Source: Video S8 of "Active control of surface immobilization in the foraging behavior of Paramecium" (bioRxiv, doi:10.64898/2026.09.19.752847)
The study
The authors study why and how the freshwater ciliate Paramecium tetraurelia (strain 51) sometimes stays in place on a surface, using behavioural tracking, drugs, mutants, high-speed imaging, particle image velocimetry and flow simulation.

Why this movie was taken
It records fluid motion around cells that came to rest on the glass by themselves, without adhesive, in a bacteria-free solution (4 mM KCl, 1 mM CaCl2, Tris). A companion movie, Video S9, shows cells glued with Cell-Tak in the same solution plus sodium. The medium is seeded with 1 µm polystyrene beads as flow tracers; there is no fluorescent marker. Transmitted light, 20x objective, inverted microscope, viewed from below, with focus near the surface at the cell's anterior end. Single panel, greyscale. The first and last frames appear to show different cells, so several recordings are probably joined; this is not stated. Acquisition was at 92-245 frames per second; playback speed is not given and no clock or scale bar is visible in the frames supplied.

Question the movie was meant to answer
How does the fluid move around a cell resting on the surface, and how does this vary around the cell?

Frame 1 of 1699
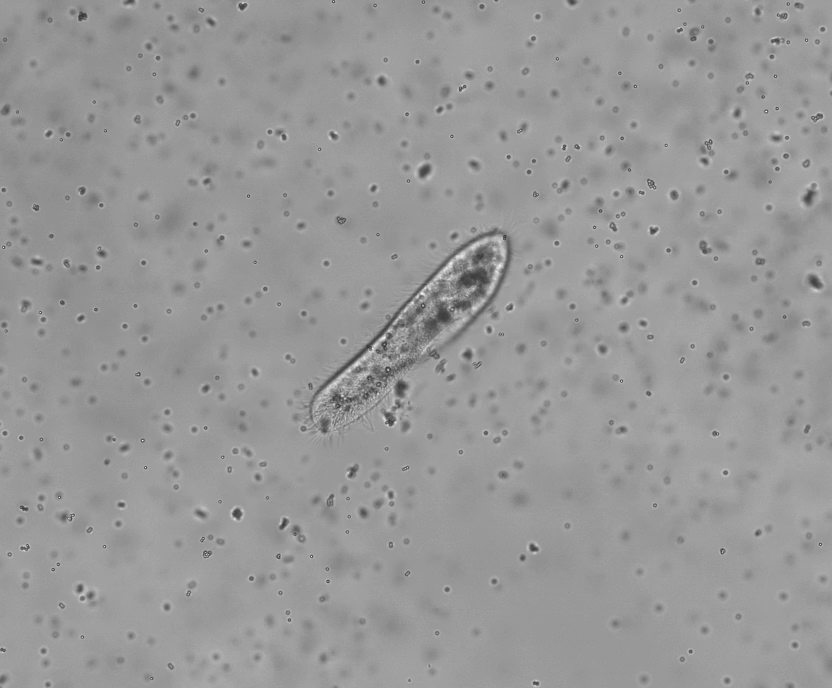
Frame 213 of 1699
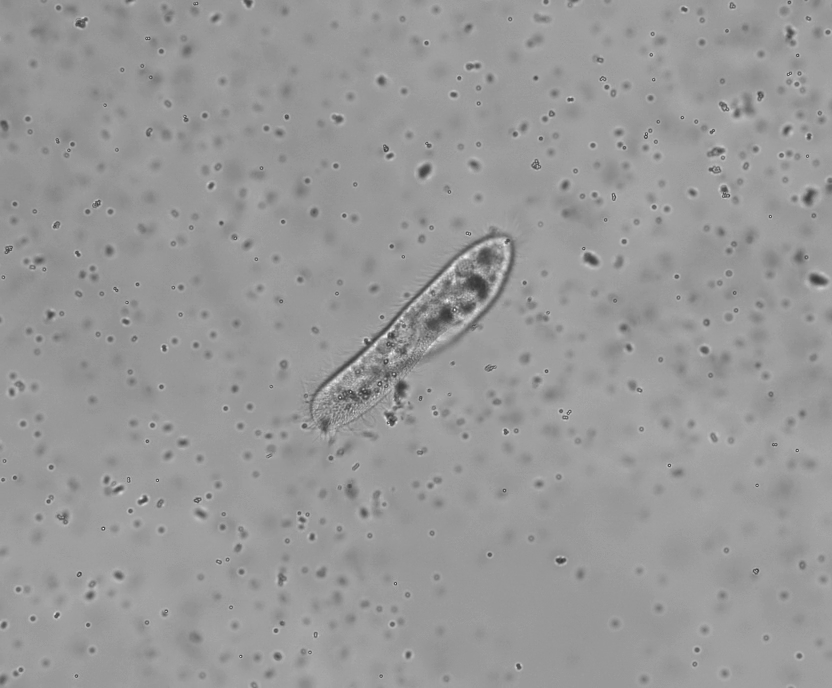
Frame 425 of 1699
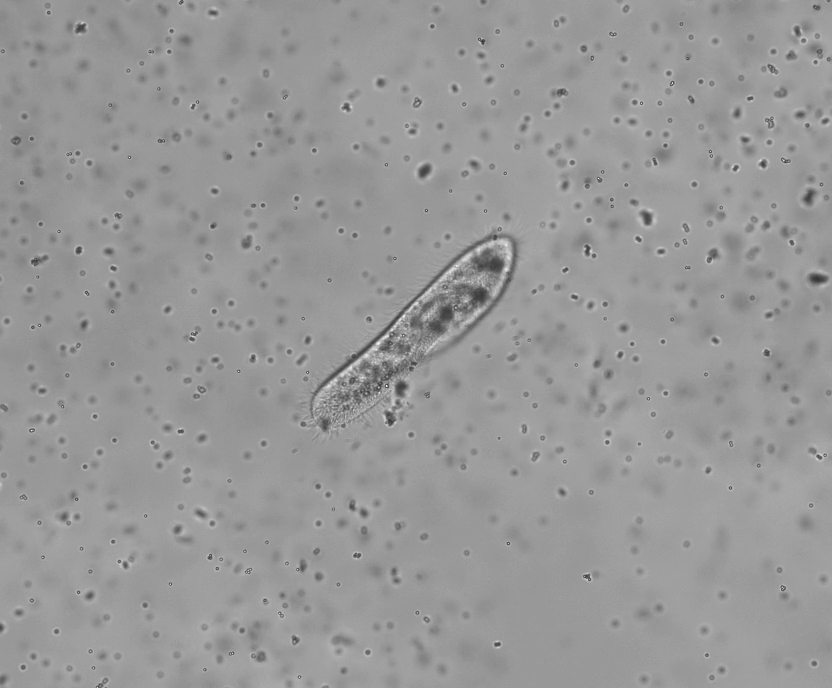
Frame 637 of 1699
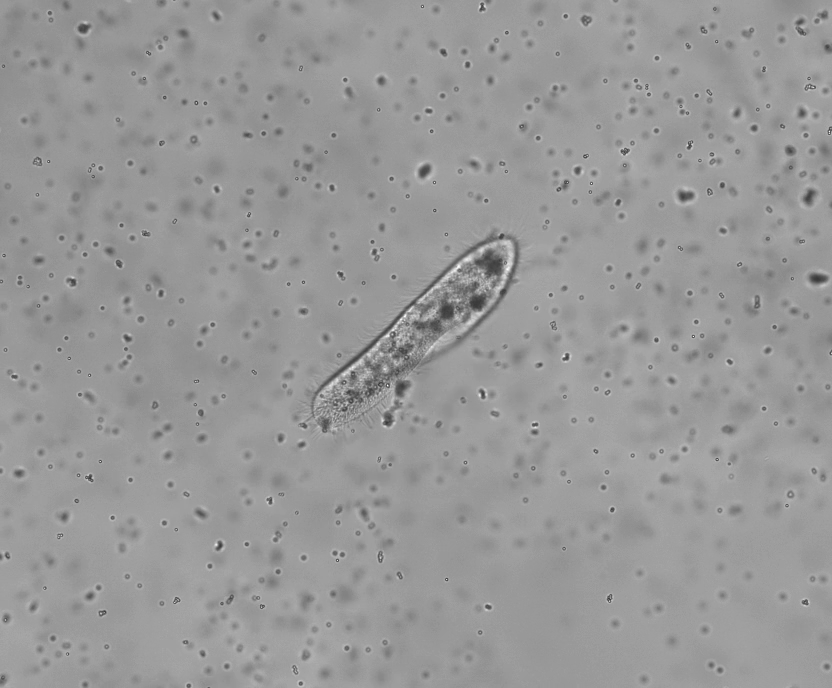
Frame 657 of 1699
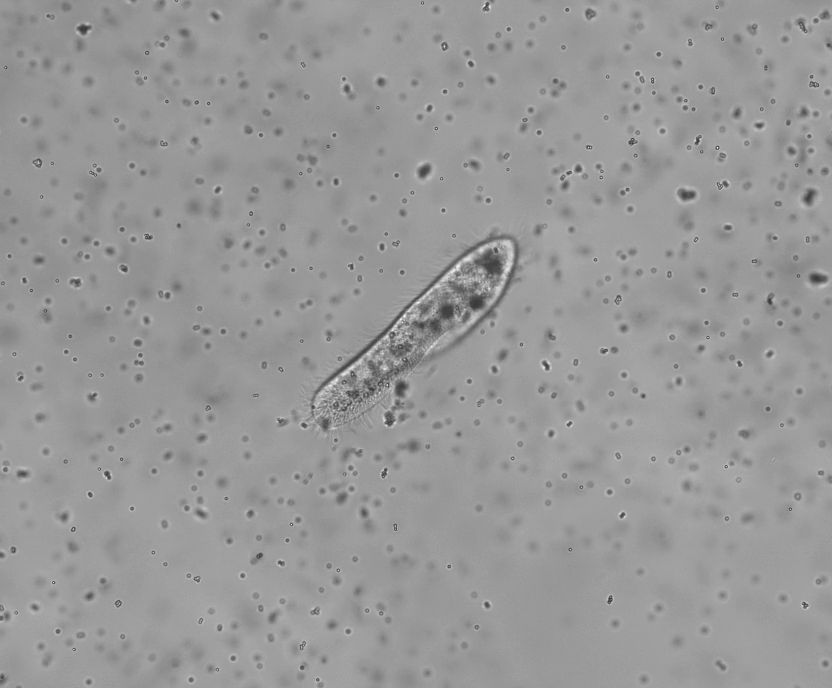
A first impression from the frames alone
All three cells expel water to the same hand side, so resting may select one body face or roll angle. Seen: facing each cell's anterior in the displayed view, the strong stream leaves the left flank in all three cells, although the cells point in different directions in the chamber. A background current or chamber slope would not track the body axis in this way. Known: the Paramecium cortex is chiral, with a fixed oral side, and free cells spiral as they swim. Inference: cells may settle only when one particular face meets the glass, either because its cilia hold better or because the one-sided thrust presses the body down only in that roll orientation. Three cells is a very small sample: if side were random, all three would match one time in four, and the authors may have chosen the examples.

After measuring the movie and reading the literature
Resting paramecia typically lie on one flank
In every resting Paramecium whose side could be scored the body lay on the same flank, and in the three filmed with beads the feeding current left on the groove side; the paper already reports this posture and current, and the movie is a mirror image of its figures.

Two tests this idea needs could not be run: the absolute handedness of the images, and whether other roll angles are unstable. The cause of any flank choice is therefore untested.

A Paramecium at rest on glass keeps its feeding current running. The first reader saw in Video S8 that the current leaves on the same hand in all three cells and suggested that cells settle on one face. The observation holds in 3 of 3, and the face preference is already in the paper.

The movie joins three recordings. I measured bead motion in each cell's own axes. Water enters mainly at the anterior end. Facing the anterior on screen, the left side carries 89%, 61% and 92% of the outward flow at 190 pixels. Cell 2 is weak: its stream runs mostly rearward. The cells point three ways, so a chamber current cannot explain the match.

The named side needs care. Fig. 5A, S2A and S2B show these three cells left-right reversed; flipping the movie reproduces them by eye. I found no statement of this in what I read. Displayed left is thus right of the heading in the figures, labelled as seen from below, which fits a right flank on the bottom glass. Which version is physically true is unproven.

By-eye scoring of Fig. S1 puts the oral groove right of the heading in 8 of 8 bottom cells and left in 12 of 12 scorable top cells. One fixed flank against the surface predicts this mirror relation. Three of three scorable cells in bacterized medium (S2) agree, as do four of four in S6/S10, which may overlap Fig. S1. Chance is unlikely unless the 21 cells were picked for posture.

Glued cells give weak support that the current follows the groove. In S9 two of three send outflow toward the other displayed side, where Fig. S2C,D place their grooves; the third is symmetric. Against this, mean speed in one of the two is higher away from the groove, and in the other it changes sign with distance.

The paper states 'stereotypical postures' on the right flank, on either surface, with strong flow on the groove side. Its supplement simulates four roll angles and marks the typical one. The finding is real, but reported and plotted.

Why this flank is chosen remains open. The authors argue against sticky cilia, and their model prescribes posture. The nearest other paper opened, on sliding P. caudatum, describes nose-down torque; the passages read name no flank. Thrust-selected roll is speculation, about 15% likely.

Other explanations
1. Coincidence or chosen examples, about 3%: 3/3 alone has p = 0.25; Fig. S1 (20/20) and S2 (3/3) extend the posture. Selection within n = 21 is not excluded.
2. Chamber drift or slope, about 1%: three different headings, with inflow and recirculation centred on each cell.
3. Display mirror: a constant flip cannot create agreement, but it reverses the named side. Shown relative to the figures in 3/3; which version is physically true is unproven.
4. Flow side intrinsic and independent of the groove, about 7%. For the groove: in S9 two glued cells have a left share of outflow of 0.25 and 0.20 at 190 px, 0.41 and 0.24 at 230 px, and the arrows in Fig. S2C,D put their grooves on that other side. Against: glued cell 2's mean speed is higher on the side away from the groove at 120 and 160 px (+0.24, +0.45), and glued 1 changes sign with distance (-0.63 to +0.13). The glued cells also differ in sodium and ciliary state.
5. Causes of selection, none tested: (a) flank cilia hold the glass better; the authors reject sticky cilia, and immobile dorsal cilia do not touch the glass. (b) One-sided oral thrust presses the body into this roll; the simulations prescribe posture and compare flow fields at four rolls, with no stability analysis in the parts I read. (c) A flatter flank.

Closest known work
The source preprint itself (10.64898/2026.09.19.752847; opened): same cells, flow and posture, with a larger sample. Left as new here: only a by-eye tally of its own Fig. S1 and the mirror mismatch between movie and figures.
PMC6284593 (opened; selected passages): P. caudatum sliding on glass, with PIV and stalled wall-contact cilia that give a nose-down torque; sliding rather than resting cells. The passages I read name no preferred flank.
PMC3794946 (not opened; title and abstract opening): Tetrahymena entrapment at the water-air interface; nothing on flank in what I saw.
PMC12151471 and PMC6813674 (not opened; openings only): ciliate left-right cortical asymmetry, background only.
Five searches found no other report of a flank preference in resting Paramecium; they cover open PubMed Central only, so older classical work is unchecked.

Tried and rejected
Reading displayed 'left' as the anatomical side: rejected, because the movie is mirrored relative to the figures. Drift or slope: rejected by the three headings. Glued cells as a clean symmetric control: rejected. Speed asymmetry (L-R)/(L+R) at 90/120/160 px was -0.79/-0.63/+0.13, -0.14/+0.24/+0.45 and -0.06/+0.11/+0.11, inconsistent between distances and, for cell 2, against the groove side. Bearing is the only S9 measure I use, and only as weak support. The black margins in S9 gave false vectors (up to 90 px) and may touch the outermost samples. Two S2 cells in a clump and one blurred Fig. S1 cell were not scored; scoring was by one reader, not blind.
Tests not run: absolute handedness, numerical figure registration, roll stability, cells as they land, Video S11.

